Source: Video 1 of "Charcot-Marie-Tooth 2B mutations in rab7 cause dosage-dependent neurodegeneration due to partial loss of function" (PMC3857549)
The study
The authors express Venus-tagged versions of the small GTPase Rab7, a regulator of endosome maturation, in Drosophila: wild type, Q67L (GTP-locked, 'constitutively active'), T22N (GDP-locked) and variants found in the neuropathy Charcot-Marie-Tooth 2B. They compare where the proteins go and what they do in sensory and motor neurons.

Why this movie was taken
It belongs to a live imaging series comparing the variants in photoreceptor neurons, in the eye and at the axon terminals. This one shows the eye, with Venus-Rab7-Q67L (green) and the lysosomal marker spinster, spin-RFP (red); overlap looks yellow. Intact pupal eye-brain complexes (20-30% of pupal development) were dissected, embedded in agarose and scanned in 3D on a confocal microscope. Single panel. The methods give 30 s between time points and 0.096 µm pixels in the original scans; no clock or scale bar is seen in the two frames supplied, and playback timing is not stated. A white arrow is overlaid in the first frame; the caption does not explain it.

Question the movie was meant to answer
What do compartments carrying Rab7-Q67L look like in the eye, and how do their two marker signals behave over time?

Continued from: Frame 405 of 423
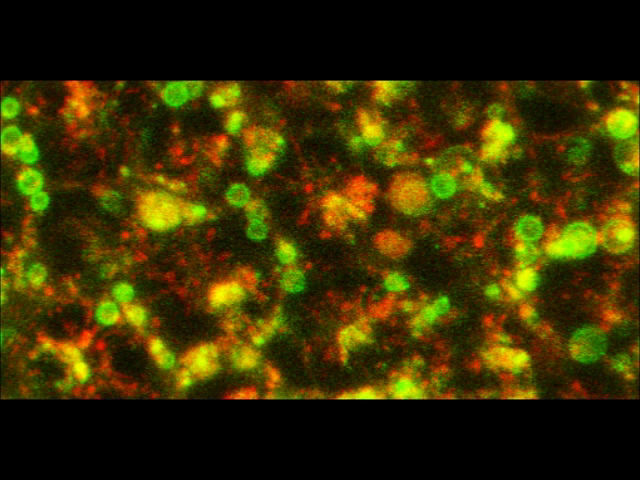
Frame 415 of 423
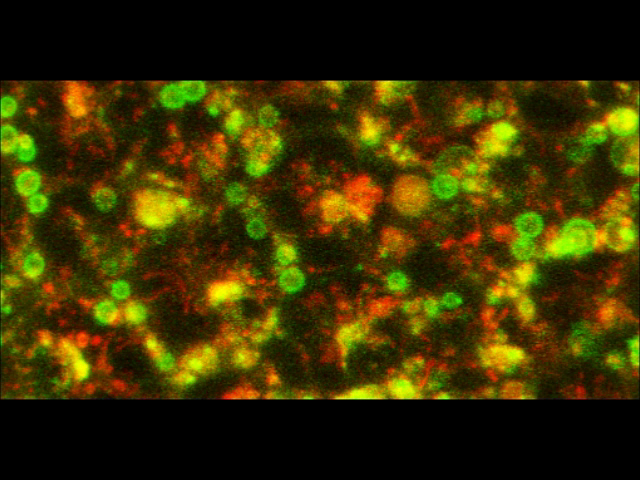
The Rab7-Q67L endosomes keep pulling out points that do not last. On the right, the wedge-shaped body regrows a tapering tip ending in a bead near the lower ring of the stacked pair, then becomes blunt again. My recoil reading therefore describes only one moment of a repeated process, probably intermittent pulling or a small vesicle docking. At the upper right, a faint endosome sharpens into a teardrop-shaped ring with a Rab7 dot off its tip; the ring later dims as a small Rab7-bearing body appears nearby. Fission is possible, but a vesicle passing through focus would look similar.

The endosome beneath the first arrowed sphere loses its side lobe and rounds up, while the sphere becomes patchy and dim. The large Rab7 disc at the lower right fades to a remnant, probably leaving focus as before.

Left of the central cluster, a spin-RFP rod appears, then vanishes, and an arched process by the stacked pair breaks into spots, so lysosomal tubules remain short-lived.

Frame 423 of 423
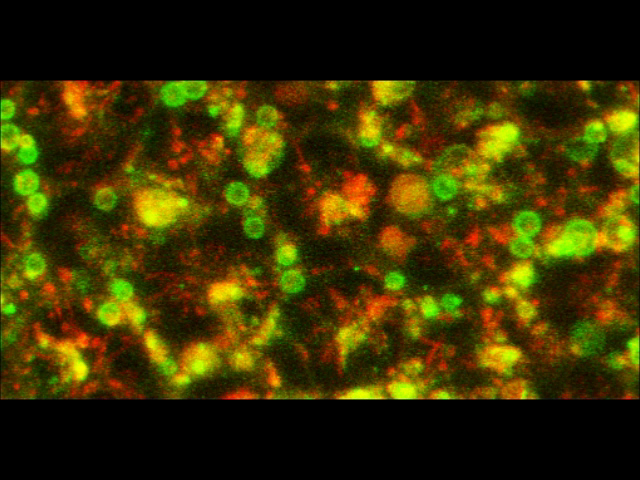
Many Rab7-Q67L endosomes stay membrane-bound and distinct to the end, in one last step of change between still periods. Left of the central spin-RFP cluster, two dim Rab7 discs sharpen into rings around dark lumens, and the large disc at the lower right partly returns, most simply by entering focus. The stacked pair still shows two separate rims.

The large endolysosome near the top changes from lobed to a smoother oval, with its Rab7-rich lower end drawn into the outline. Absorption of the docked endosome is possible, but earlier overlaps reversed and no later scan tests this one. The first arrowed sphere regains a compact, spin-RFP-rich form, so its dimming was not loss of lysosomal membrane.

A thin spin-RFP thread ending in a bead appears beside that endolysosome, probably a lysosomal tubule or a carrier trailing membrane. Overall, most rings keep Rab7-Q67L, yet both arrowed compartments lost their Rab7 rims as they became rich in spin-RFP. Contacts are frequent and lysosomal tubules short-lived, but no fusion is unambiguous.

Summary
Photoreceptor neurons send endocytosed membrane proteins through Rab7-bearing late endosomes to lysosomes. Here those endosomes dock and part, two of them change identity, and lysosomal membrane repeatedly extends tubules. The movie holds 86 distinct scans; if each is one 30 s time point, it spans about 42 minutes.

At frame 1, Rab7-Q67L outlines many round endosomes poor in spin-RFP, alongside mixed endolysosomes and spin-RFP patches. Small endosomes repeatedly touch and leave larger ones. Several apparent fusions between frames 105 and 397 later reversed, and none is proven.

The first arrowed compartment loses its Rab7 rim and becomes spin-RFP-rich between about frames 64 and 136 (roughly 8 minutes). The second, the largest ring, changes more slowly. Spin-RFP in its lumen rises from about frame 82 and reaches roughly five times its early level by 312 (about 23 minutes later). Its Rab7 rim stays bright until about 200, halves by 312 and is nearly gone by 352. It then fades from view after 370, probably by leaving focus.

Spin-RFP tubules radiate from clusters throughout, most extensively around the central cluster at about frames 213-262.

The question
The movie answers it largely. Rab7-Q67L compartments are mostly round: thin-rimmed rings with little spin-RFP, or bodies filled with both markers (frame 1). Over time the fates differ. Many rings keep Rab7 and gain little spin-RFP, but both arrowed compartments gain spin-RFP and lose a distinct Rab7 rim. In the largest, spin-RFP rises well before most Rab7 is lost. This looks like maturation toward a lysosome despite GTP-locked Rab7. Neighbouring rings keep their Rab7, and spin-RFP rises as Rab7 falls, so bleaching or focal drift is an unlikely full explanation. In the companion wild-type eye movie, the arrowed compartment also passes from Rab7-rich to spin-RFP-rich, so the switch is not peculiar to this variant; one compartment each cannot show whether its speed differs. How spin-RFP is delivered is not resolved.

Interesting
1. Rab7-Q67L appears to leave maturing compartments (frames 64-136 and 204-352). This is unexpected, since in HeLa cells Q67L is described as unable to be released from membranes and blocks separation of Rab7-bearing from Rab7-free late compartments (PMC7073467). Residual GTP hydrolysis, export in small vesicles or degradation could explain it. I am confident of the marker shift, much less of its cause. Photobleaching Venus on single rings, or photoactivating tagged Rab7, with full 3D tracking would measure exchange and departure.

2. Spin-RFP fills the largest compartment while its outline narrows by about 15% rather than enlarging (frames 82-312). Small carriers or transient fusion might deliver it, and a small mixed vesicle does merge visually with its edge at 312-330, but only after most filling. Lumenal signal could mean internal membranes or cleaved RFP. Confidence is good for the filling, low for the route. Correlative electron microscopy, a lumenal content-mixing dye and HOPS (tethering complex) knockdown would separate these.

3. Spin-RFP tubules carrying little Rab7-Q67L repeatedly extend and disappear (frames 118, 226, 244, 294, 352). They may recycle lysosomal membrane independently of Rab7. Confidence is good that tubules exist, moderate for true retraction given focal movement. Faster volumetric imaging with microtubule disruption, or kinesin or Arl8 loss, would test this.

